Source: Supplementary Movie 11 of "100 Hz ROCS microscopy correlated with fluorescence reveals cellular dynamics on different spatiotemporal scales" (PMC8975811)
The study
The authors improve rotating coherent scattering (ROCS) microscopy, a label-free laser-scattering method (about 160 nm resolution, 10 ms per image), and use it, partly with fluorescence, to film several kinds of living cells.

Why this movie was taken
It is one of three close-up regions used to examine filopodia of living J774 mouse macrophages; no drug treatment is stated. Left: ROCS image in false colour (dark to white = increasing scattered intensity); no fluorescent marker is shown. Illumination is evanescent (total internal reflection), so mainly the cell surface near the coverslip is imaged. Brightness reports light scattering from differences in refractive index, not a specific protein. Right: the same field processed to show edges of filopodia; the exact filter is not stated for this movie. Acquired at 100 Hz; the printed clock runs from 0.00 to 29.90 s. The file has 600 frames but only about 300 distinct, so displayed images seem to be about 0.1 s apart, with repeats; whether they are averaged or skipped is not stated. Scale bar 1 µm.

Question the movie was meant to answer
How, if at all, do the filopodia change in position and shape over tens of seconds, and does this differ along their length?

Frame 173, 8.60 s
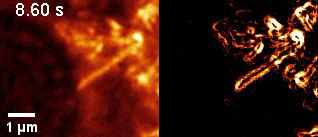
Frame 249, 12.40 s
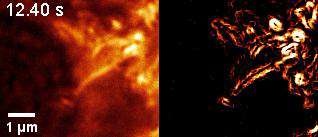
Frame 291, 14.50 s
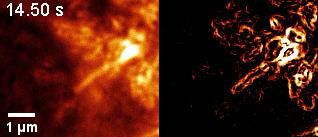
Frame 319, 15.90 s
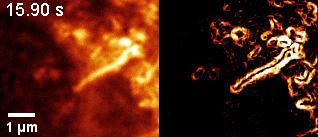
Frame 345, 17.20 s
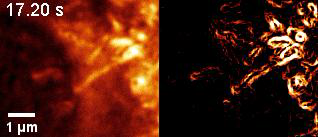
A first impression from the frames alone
A nearly fixed cortical spot sits beside a rapidly changing root. Seen: a round, strongly scattering spot next to the root can be followed in most sampled frames from about 8.5 to 28 s. By eye it shifts only about 0.2 µm toward the cell, mostly before 23 s (roughly 0.01 µm/s), while root and junction well under 1 µm away change within 0.3 s. The notes do not track it. Inference: if it is one object, the cortex here cannot all be moving together, so the rocking must be local to the bundle or membrane above a steadier layer. The slow cellward drift could be weak rearward cortical flow, and the spot could be an adhesion, a podosome-like core or a vesicle.

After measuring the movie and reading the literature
A bright spot slides inward, then parks
In one macrophage film, a single small bright spot beside the base of a filopodium slides about half a micrometre toward the cell and then stops, while the patches around it do not move with it; what the spot is made of is unknown.

One bright spot, in one film, was tested. No marker or depth information exists, so its nature and the cause of its motion are untested.

The first reader saw a round spot next to the root of a macrophage filopodium and judged it nearly fixed. The pixels confirm the numbers: from 8.5 to 28 s it shifts 0.17 µm toward the cell at about 0.01 µm/s, mostly before 23 s. It can be followed in 600 of 600 frames with no step above 77 nm, and of 27 distinct tracks in the field it is the only jump-free one. The background stays registered within 7 nm, so the stage did not carry it.

That window misses most of the motion. Followed from the start, the spot travels 0.55 µm, beginning near 0.1 µm/s and nearly stopping by 20 s; a decaying approach fits better than a constant drift. Before about 8 s it is the end of a hook with a second spot beside it, and there is a small unexplained step near 13.3 s, so one material object is likely rather than proven.

Does the surrounding cortex move with it? A coarse patch test says no: the spot's patch shifts 0.33 µm inward while six others shift between -0.04 and +0.11 µm. The bright boundary level with it moves outward. This rules against my first idea, a retracting edge, and gives no support to the reader's weak rearward flow of the cortex as a sheet. It does support the reader's main point that this cortex does not move as one. The root's brightness changes about twice as much as the spot's over 0.3 s, without special coupling between them. A steadier layer beneath the bundle cannot be tested.

Repeats are scarce. In Movie 8, 1 of 23 steady tracks slides inward and slows, and 4 of the 6 that moved have an outward component. Movie 9 has only near-immobile spots, found after lowering the threshold, and Movie 10 has none.

A local dense fold, protrusion remnant or actin knot is the likeliest reading, at about even odds; an interference crest, adhesion core or vesicle remain possible. The paper outlines this region in Fig. 3c but does not enlarge or analyse it. Inward transport of peripheral actin in the same cell type was already described with this kind of microscope. What remains new is a single measured track.

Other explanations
1) Interference maximum or crest of a changing membrane fold, not one object: about 20%. For: hook and double spot, the 13.3 s step, the paper's warning that structures under about 160 nm can appear as speckles, and the absence of shared motion in neighbours. Against: no step above 77 nm and a stable compact form later.
2) Adhesion or podosome-like core that slid and anchored: about 14%. For: near-complete halt after 20 s. Against: 0.1 µm/s at first, fast for an anchored adhesion (established knowledge); no ring seen.
3) Vesicle or granule: about 14%. For: compact, moves independently of its neighbours. Against: small steps, no run or reversal.
4) Stage drift, fixed debris or splice: under 2%. Background fixed within 7 nm; no outlying frame difference at the moments checked.

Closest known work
Nearest: PMC4964612 (passages opened). Same: J774 macrophages, the same kind of microscope, directed transport of actin structures from the periphery inward, and patterns moving inward and outward. Differs: after beads bind, at cell scale, and the passages describe no individual spot beside a filopodium root. What is left as new: one measured track that decelerates to rest while adjacent patches do not follow.
PMC6689027 (passages opened): retrograde patches in filopodia 31 ± 5 nm/s, shrinkage 28 nm/s. Same speed range; differs in being inside labelled filopodia of other cells.
PMC8960877 (passages opened): filopodia sweep about their base and carry beads inward at about 150 nm/s; no cortical spot.
PMC7296148 (opening, methods and start of results read): lateral drift of actin bundles linked to retrograde flow in fibroblasts; no spot beside a root.
PMC6750930 (abstract opening only): membrane particles left behind by macrophage filopodia; this spot instead moves inward.

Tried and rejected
Retracting edge as the carrier: the boundary level with the spot moves outward. Sheet-wide inward flow: six other patches move -0.04 to +0.11 µm against +0.33 for the spot patch. General inward trend of spots in Movie 8: 4 of the 6 that moved have an outward component. Gaussian fits hit the width limit and were dropped. Root and bar trackers wandered onto this spot, so the root is described by brightness and patches. Template placement of Movie 11 in Movie 8: scores about 0.85 at scattered times, not accepted. Edge position in rows 85-105 was erratic and not used. Splice at frames 263 and 345: not supported. Spot-root brightness coupling: no stronger than with the whole field.

